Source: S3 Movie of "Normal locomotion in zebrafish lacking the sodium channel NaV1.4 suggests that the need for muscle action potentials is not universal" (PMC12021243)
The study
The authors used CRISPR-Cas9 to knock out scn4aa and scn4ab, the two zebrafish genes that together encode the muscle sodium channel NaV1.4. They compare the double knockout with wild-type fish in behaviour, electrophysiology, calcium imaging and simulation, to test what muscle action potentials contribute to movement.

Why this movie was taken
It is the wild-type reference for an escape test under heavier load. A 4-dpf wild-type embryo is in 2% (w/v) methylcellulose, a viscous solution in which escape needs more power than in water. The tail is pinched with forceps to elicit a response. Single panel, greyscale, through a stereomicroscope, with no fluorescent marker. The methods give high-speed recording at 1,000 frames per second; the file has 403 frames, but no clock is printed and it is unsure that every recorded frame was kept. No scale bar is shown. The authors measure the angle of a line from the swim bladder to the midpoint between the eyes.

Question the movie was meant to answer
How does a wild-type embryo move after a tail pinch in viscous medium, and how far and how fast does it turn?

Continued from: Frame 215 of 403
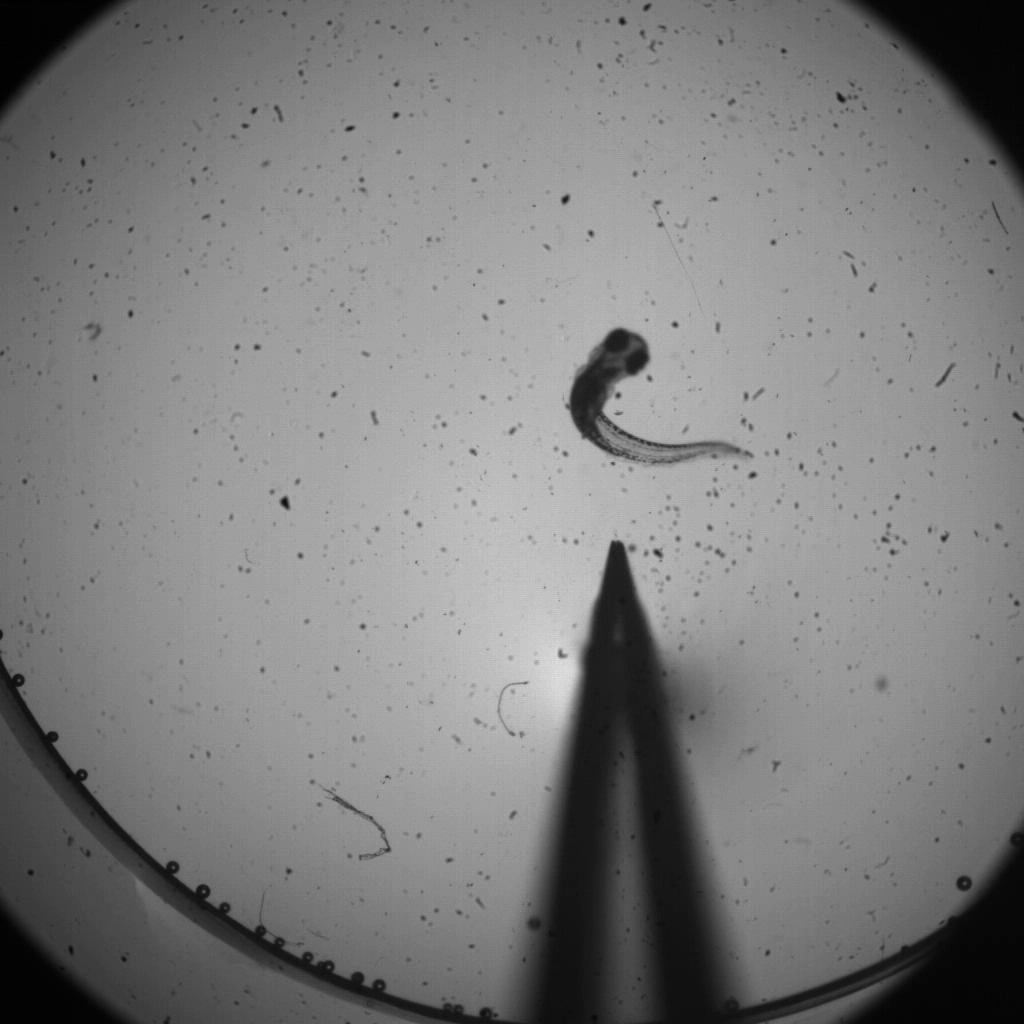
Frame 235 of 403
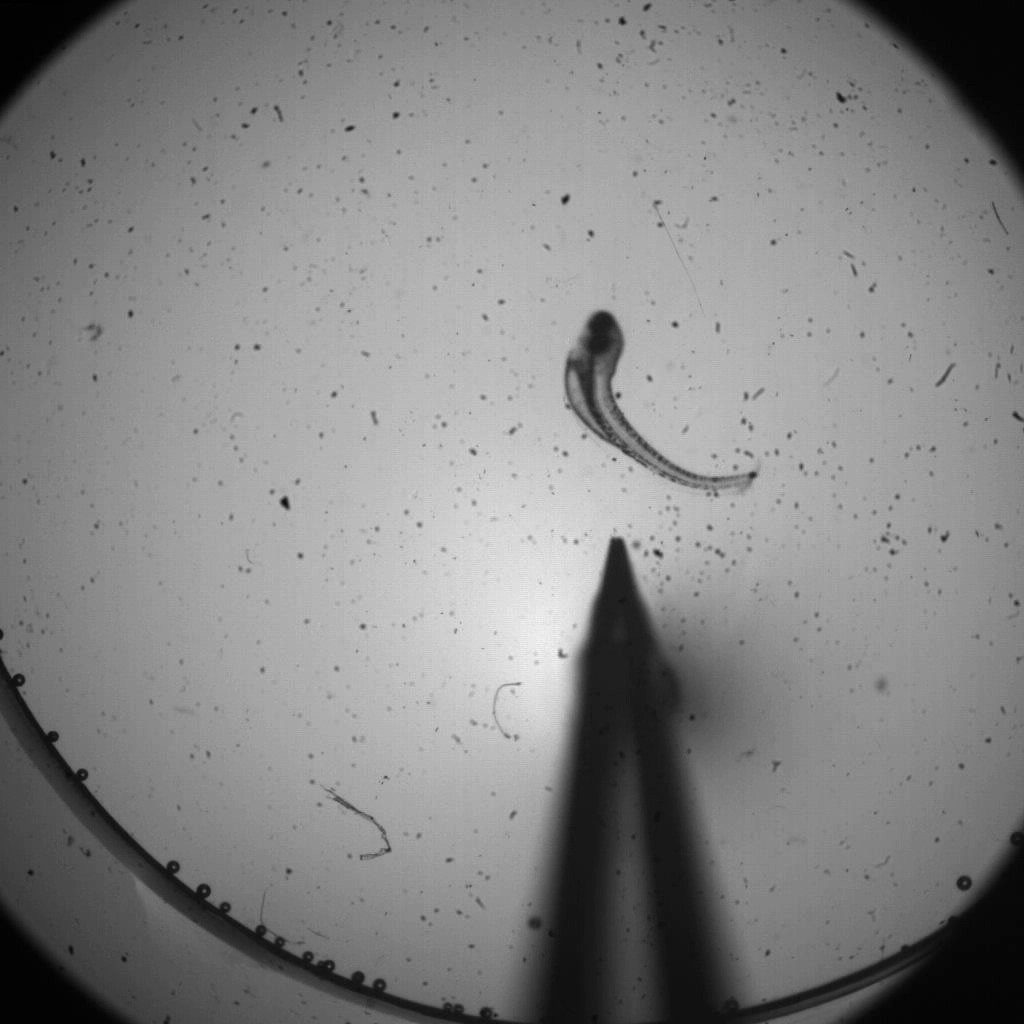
The trunk bend is easing and its curvature is spreading toward the tail, as the front myotomes probably relax. The sharp curve behind the head is held until about frame 222–225, the longest-held bend so far since release, with the head about 49° to one side. It then opens quickly as curvature spreads into the tail, whose tip loses its slight opposite curve and hooks the same way as the bend. Contraction passing to rear myotomes could produce this, but drag on a tail sweeping outward would also bend the tip that way.

The head swings back by about 30°, mostly after 228, to within about 20° of its starting axis. The head moves forward a little while the tail end shifts backward, indicating mostly body straightening.

The fish also rolls until its flank shows and the eyes overlap, making the angle less reliable. The yolk now lies outside the curve, opposite to frame 202, so roll, and perhaps dorsoventral flexion, contributes to the shape. Some of the opening may thus be rotation out of view rather than relaxation, and elastic recoil may help.

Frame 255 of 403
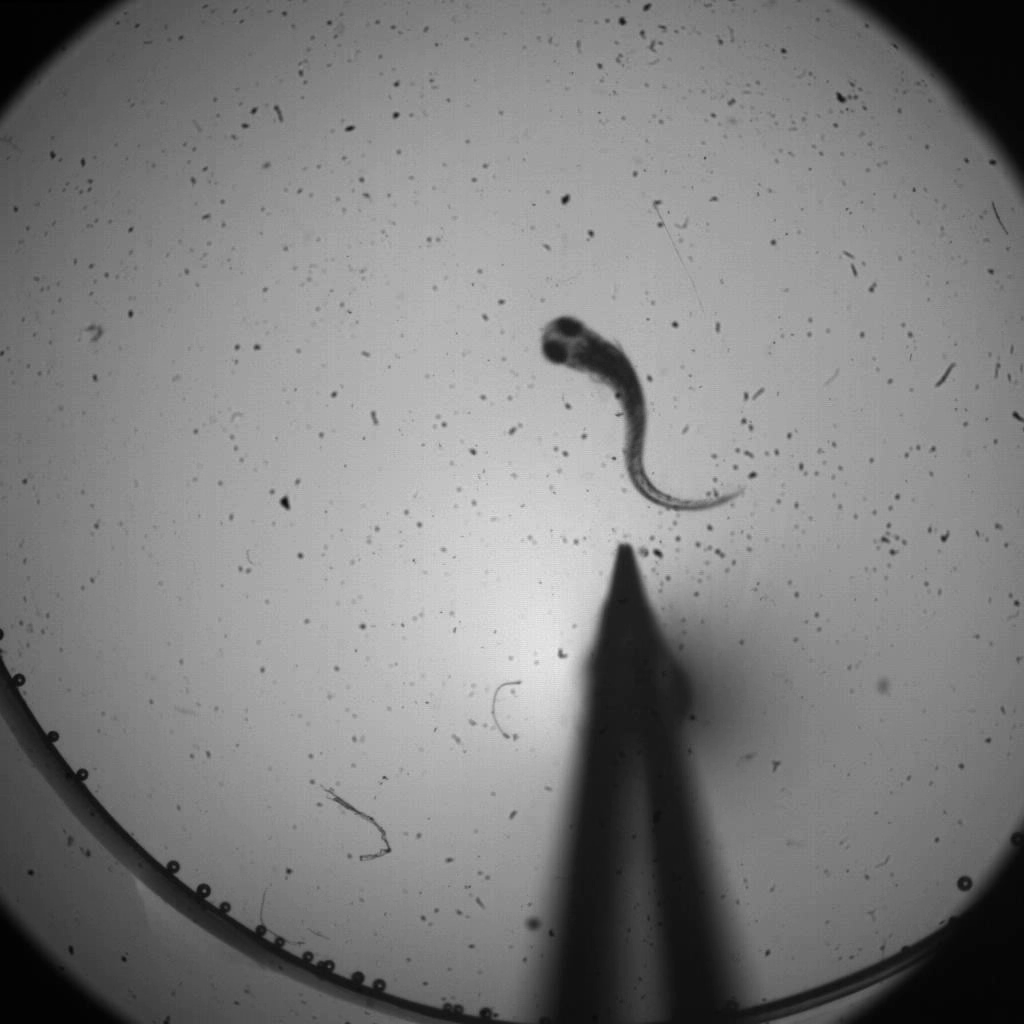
The fish makes its fastest head swing of the movie so far, as contraction probably starts in the front myotomes of the opposite flank while the earlier bend is still travelling down the tail. The trunk bend first deepens again through frame 245, carrying the head to about 35° on one side; renewed contraction, or the fish rolling level and bringing the bend into view, could explain this. The bend then moves tailward, the front trunk straightens by 252 and curves the other way by 255, giving an S shape. In zebrafish generally, crossed spinal inhibition separates the two flanks' activity.

The swim-bladder-to-eyes line turns by about 75–80° between 248 and 255, averaging 11° and peaking at 12–13° per ms near 252. Both eyes stay separate from about 240, so this is mainly a lateral turn and the estimate is firmer than those made during rolling. Such speed against viscous drag shows strong, rapid fibre activation, though elastic recoil from the earlier bend may help.

The head gains no forward distance.

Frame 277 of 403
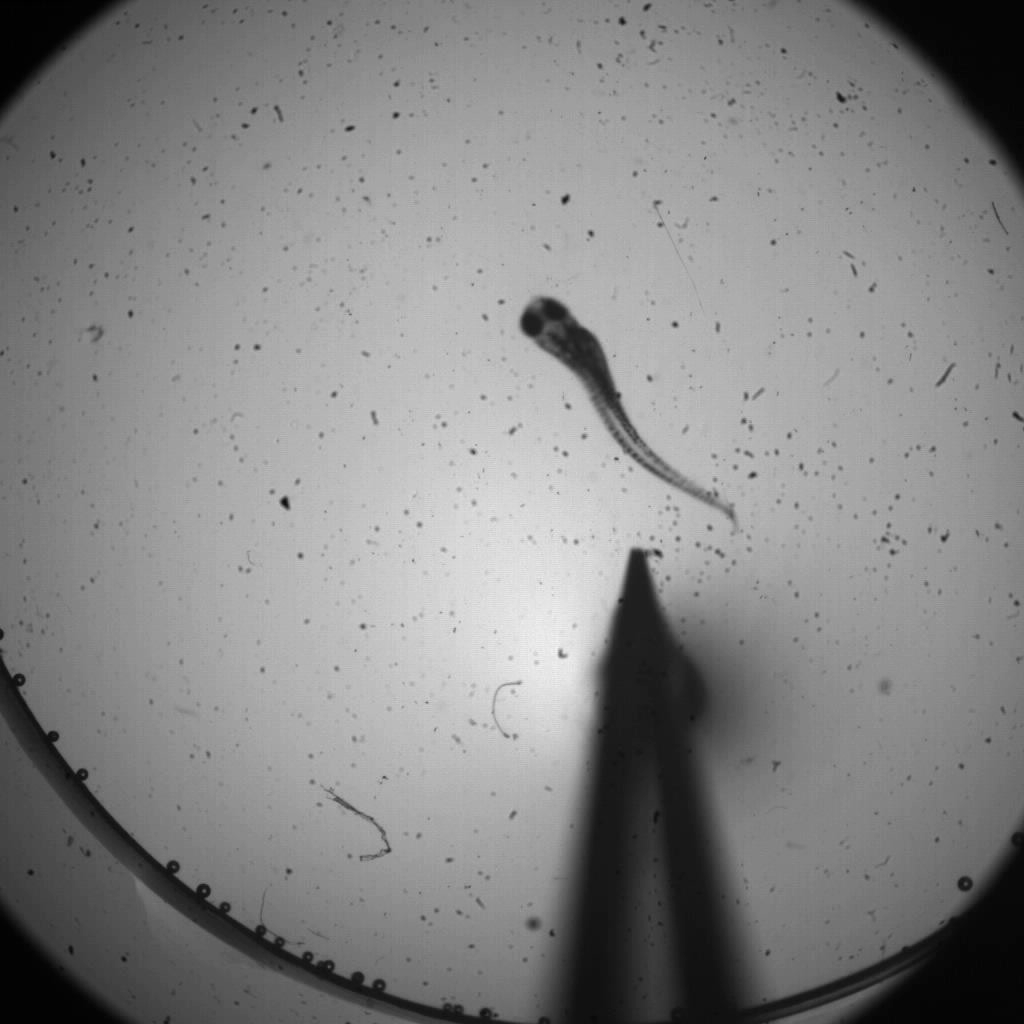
The fish completes its fast turn and then reverses it, as contraction probably passes to the other flank. The swing that began near frame 244 continues for another 25° after 255 but slows, and the head reaches its limit near 261. The whole turn is about 115–120°, from 35° on one side of the starting axis to about 82° on the other. The new trunk bend deepens with it, then moves from mid-body into the tail by 266–270, while the front trunk curves the opposite way. By 277 the bend survives only as a small hook at the tail tip.

The head swings back about 60° from 261 to 273, averaging 5° per ms and reaching about 8, then turns about 20° the other way by 277, with the next stroke already under way. The two reversals come about 12 frames apart, so the viscous load does not prevent fast handover between the flanks.

The head gains little ground, partly through body straightening. Both eyes stay separate, so the swings are mainly lateral.

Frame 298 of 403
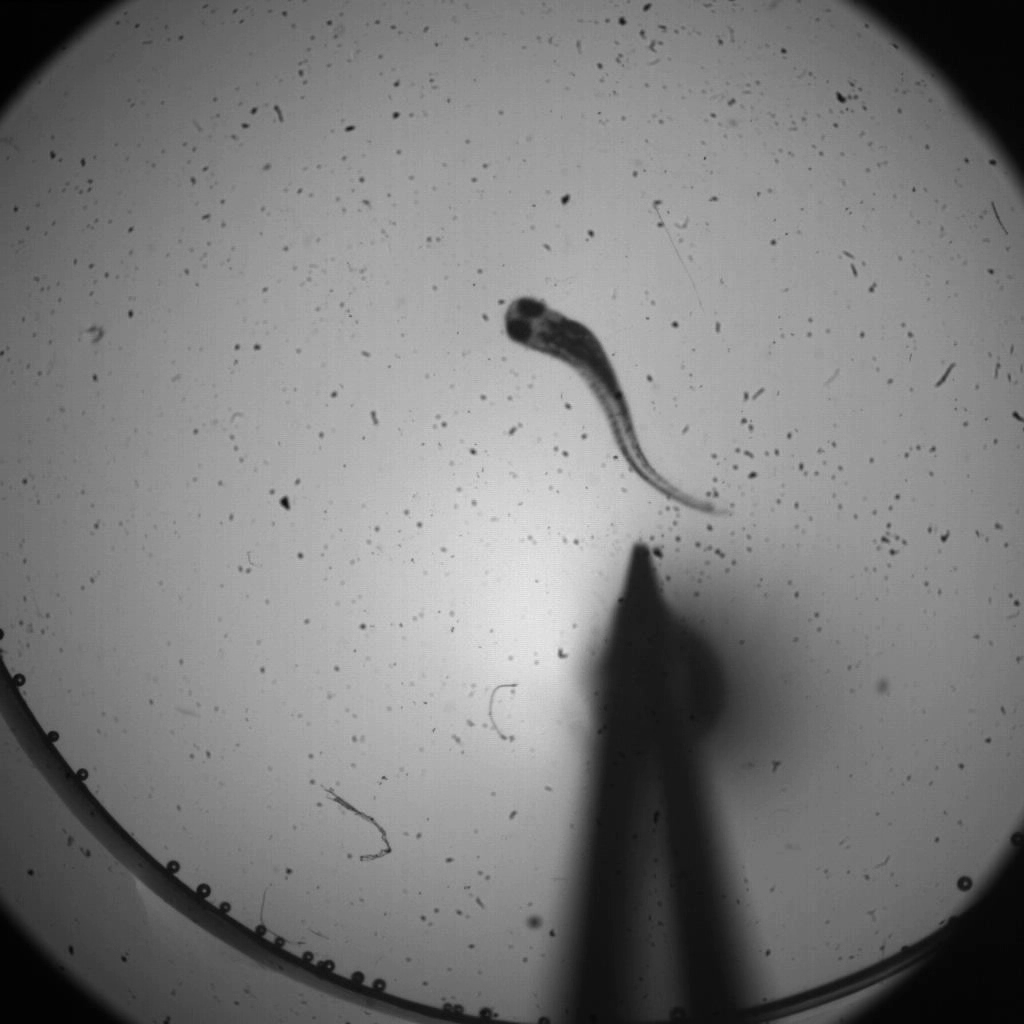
The fish has shifted from large turns to steady swimming, with contraction probably alternating between its flanks and passing down the myotomes on each stroke. The front-trunk bend deepens by frame 281, reaches the rear half of the body by 287 and the tail end by 291. By then the front trunk curves the opposite way, giving an S shape. The posture at 277 nearly recurs at 295, and the next bend is building at 298, so a cycle takes about 18 ms (55 Hz).

The head swings about 57° between 282 and 291, then roughly 45° back by 298, half or less of the earlier turn of 115–120°. Each flank's force must therefore rise and fall quickly, though movement alone cannot tell NaV1.4 spikes from brief endplate depolarisation.

Over that cycle the head gains only a few percent of body length, probably because much of the stroke slips in the viscous medium.

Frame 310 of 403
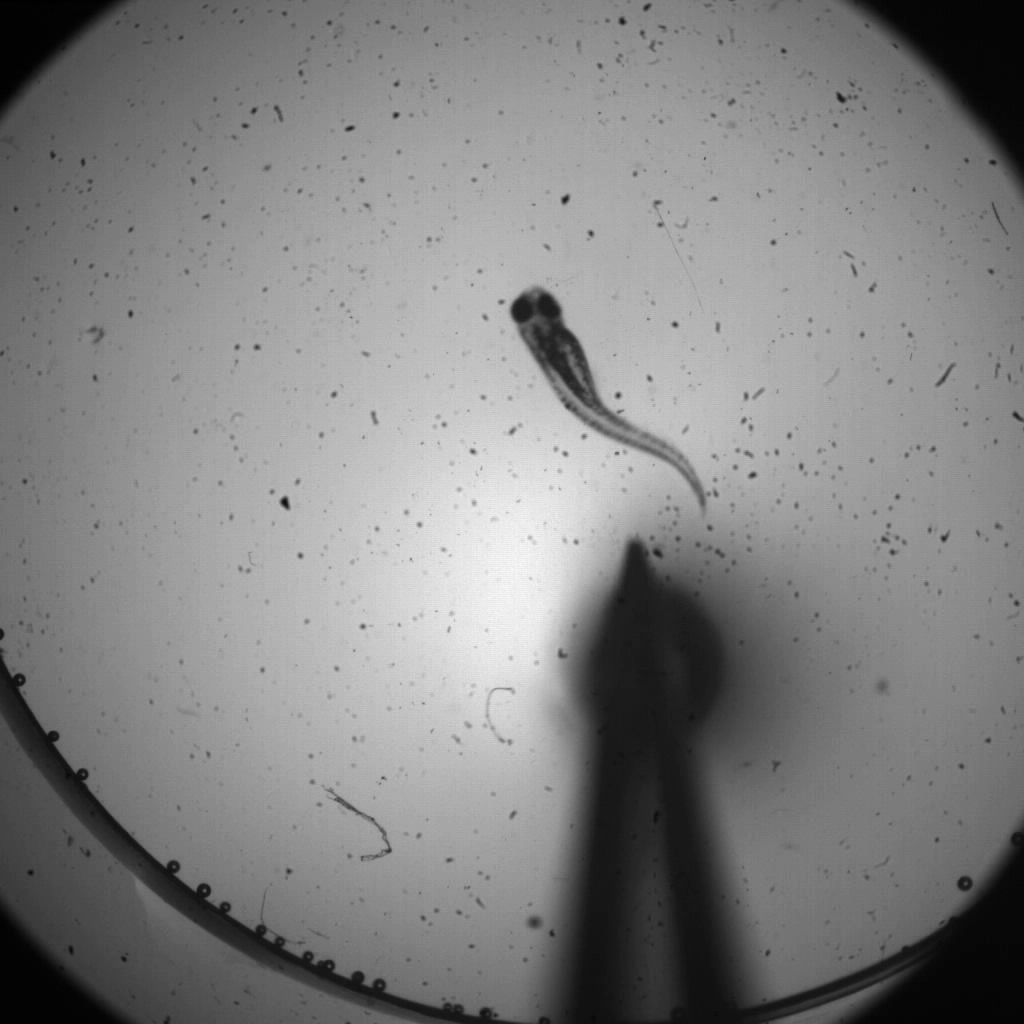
The fish carries on steady swimming, as contraction probably hands over from one flank to the other. The front-trunk bend of frame 298 passes through mid-body by 302 and into the rear by 304–306, erasing the older tail-tip hook. It is still on the tail at 310, while the front trunk curves the opposite way in a new S that roughly mirrors 298. Front myotomes must therefore have largely relaxed while bending persists behind them, as sequential contraction would produce, though methylcellulose drag adds to the tail's lag.

The head turns about 10° further until 301, then swings back by roughly 45° by 310, averaging 5° and reaching about 7° per ms. Half a cycle takes about 9 ms, matching the 18 ms cycle seen before, so the rhythm is steady. Both eyes stay visible, so these are mainly lateral strokes.

The head recoils, then moves forward as the trunk straightens, netting about 5% of body length at most.

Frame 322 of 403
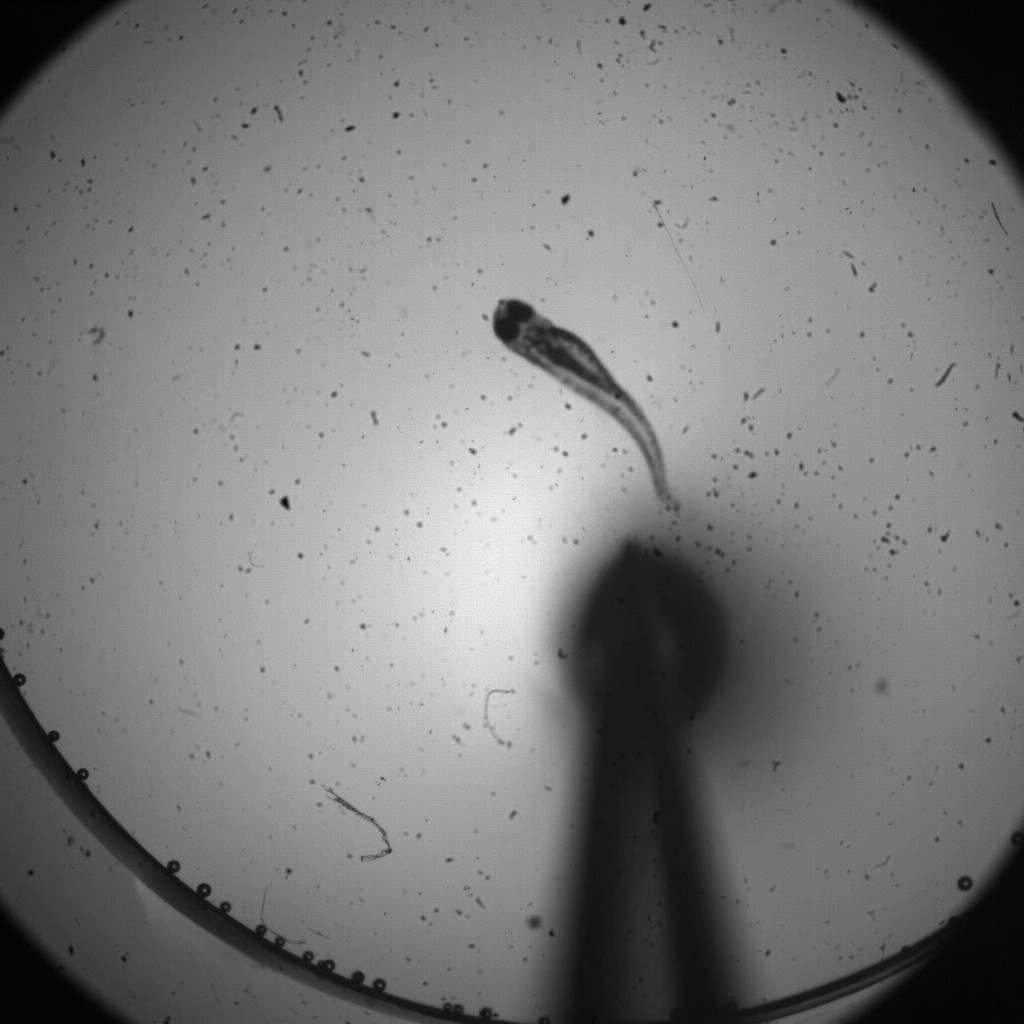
The fish completes another swimming stroke, with contraction probably passing to the opposite flank. The bend at mid-body in frame 310 erases the old tail hook by 314 and moves into the rear body by 316–318, surviving only as a trace at the tail tip by 322. The opposite bend starts behind the head by 316 and then spreads tailward, turning the S into nearly a single C. Front and rear myotomes are therefore probably in opposite phases for a few frames, with drag adding to the tail's lag.

The head swings about 35° by 318, at up to 6° per ms, and starts back by 322. That is less than the 45–57° of the preceding strokes, so the strokes are getting shallower. It reached this same side near 301, so the cycle is about 17 ms and the rhythm has not slowed. Weaker motor drive per stroke is a likely reason, although tiring muscle or roll could contribute.

The eyes move closer together and the yolk shows outside the curve, so some roll remains. The head shifts mainly sideways, with little net advance.

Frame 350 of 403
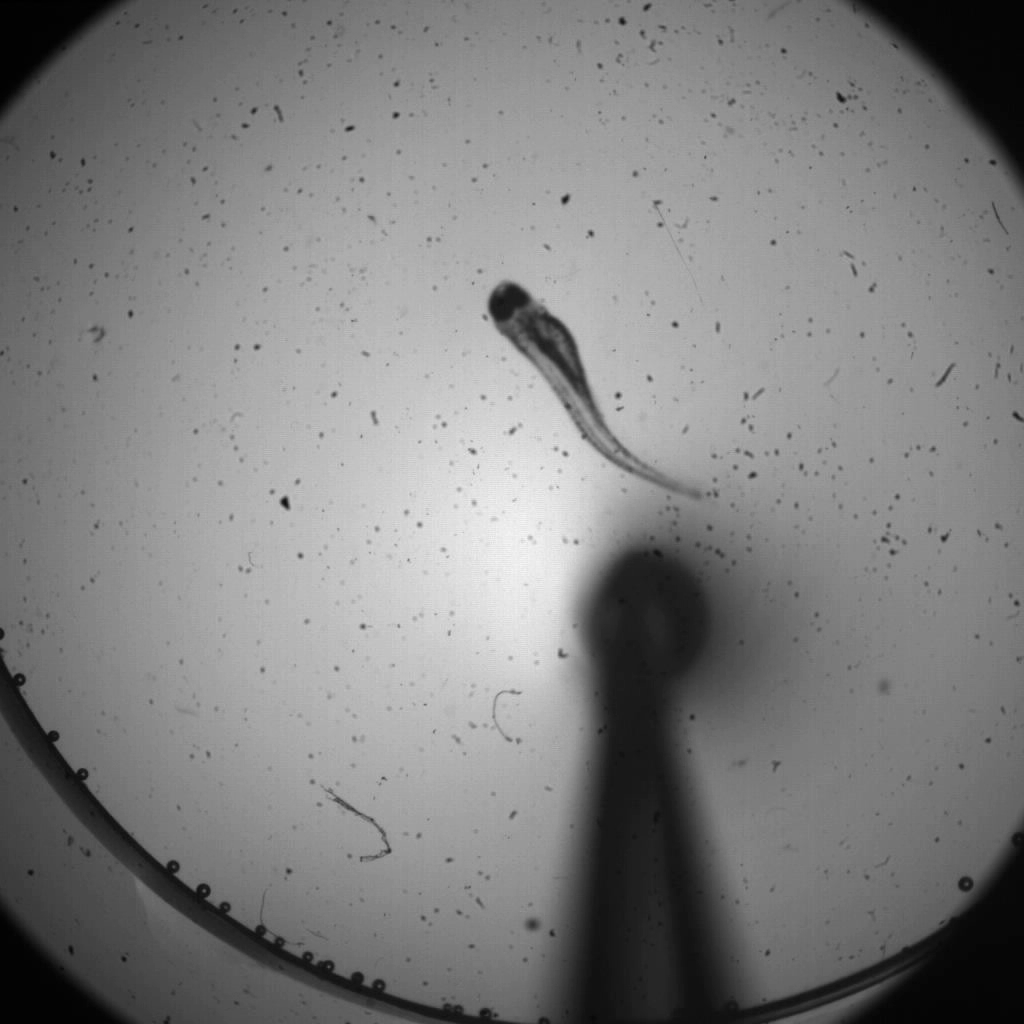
The fish keeps its swimming rhythm but swings its head less, probably as the response settles from forceful turning into shallower strokes. The head reverses at frames 328, 336 and 345, and postures at 327 and 331 nearly recur at 345 and 350, so the cycle is about 18 ms (55 Hz), matching my earlier estimate. In each cycle, the bend passes from mid-body onto the tail and shrinks to a tail-tip hook while the front trunk curves the other way.

Each head swing is now about 28°, compared with 35° up to frame 318 and 45–57° before that, while the tail still sweeps widely. Fewer fast muscle fibres may be recruited per stroke, since in larval zebrafish stronger movements bring in progressively more of them (PMC11697752). Tiring muscle, or roll hiding some yaw, could also contribute. The eyes separate at 327 and 345 and overlap more between, so rolling seems tied to the stroke.

Matched postures show only 2–5% of a body length gained per cycle. The unslowed rhythm says that the timing of the spinal drive has changed less than the size of its effect.

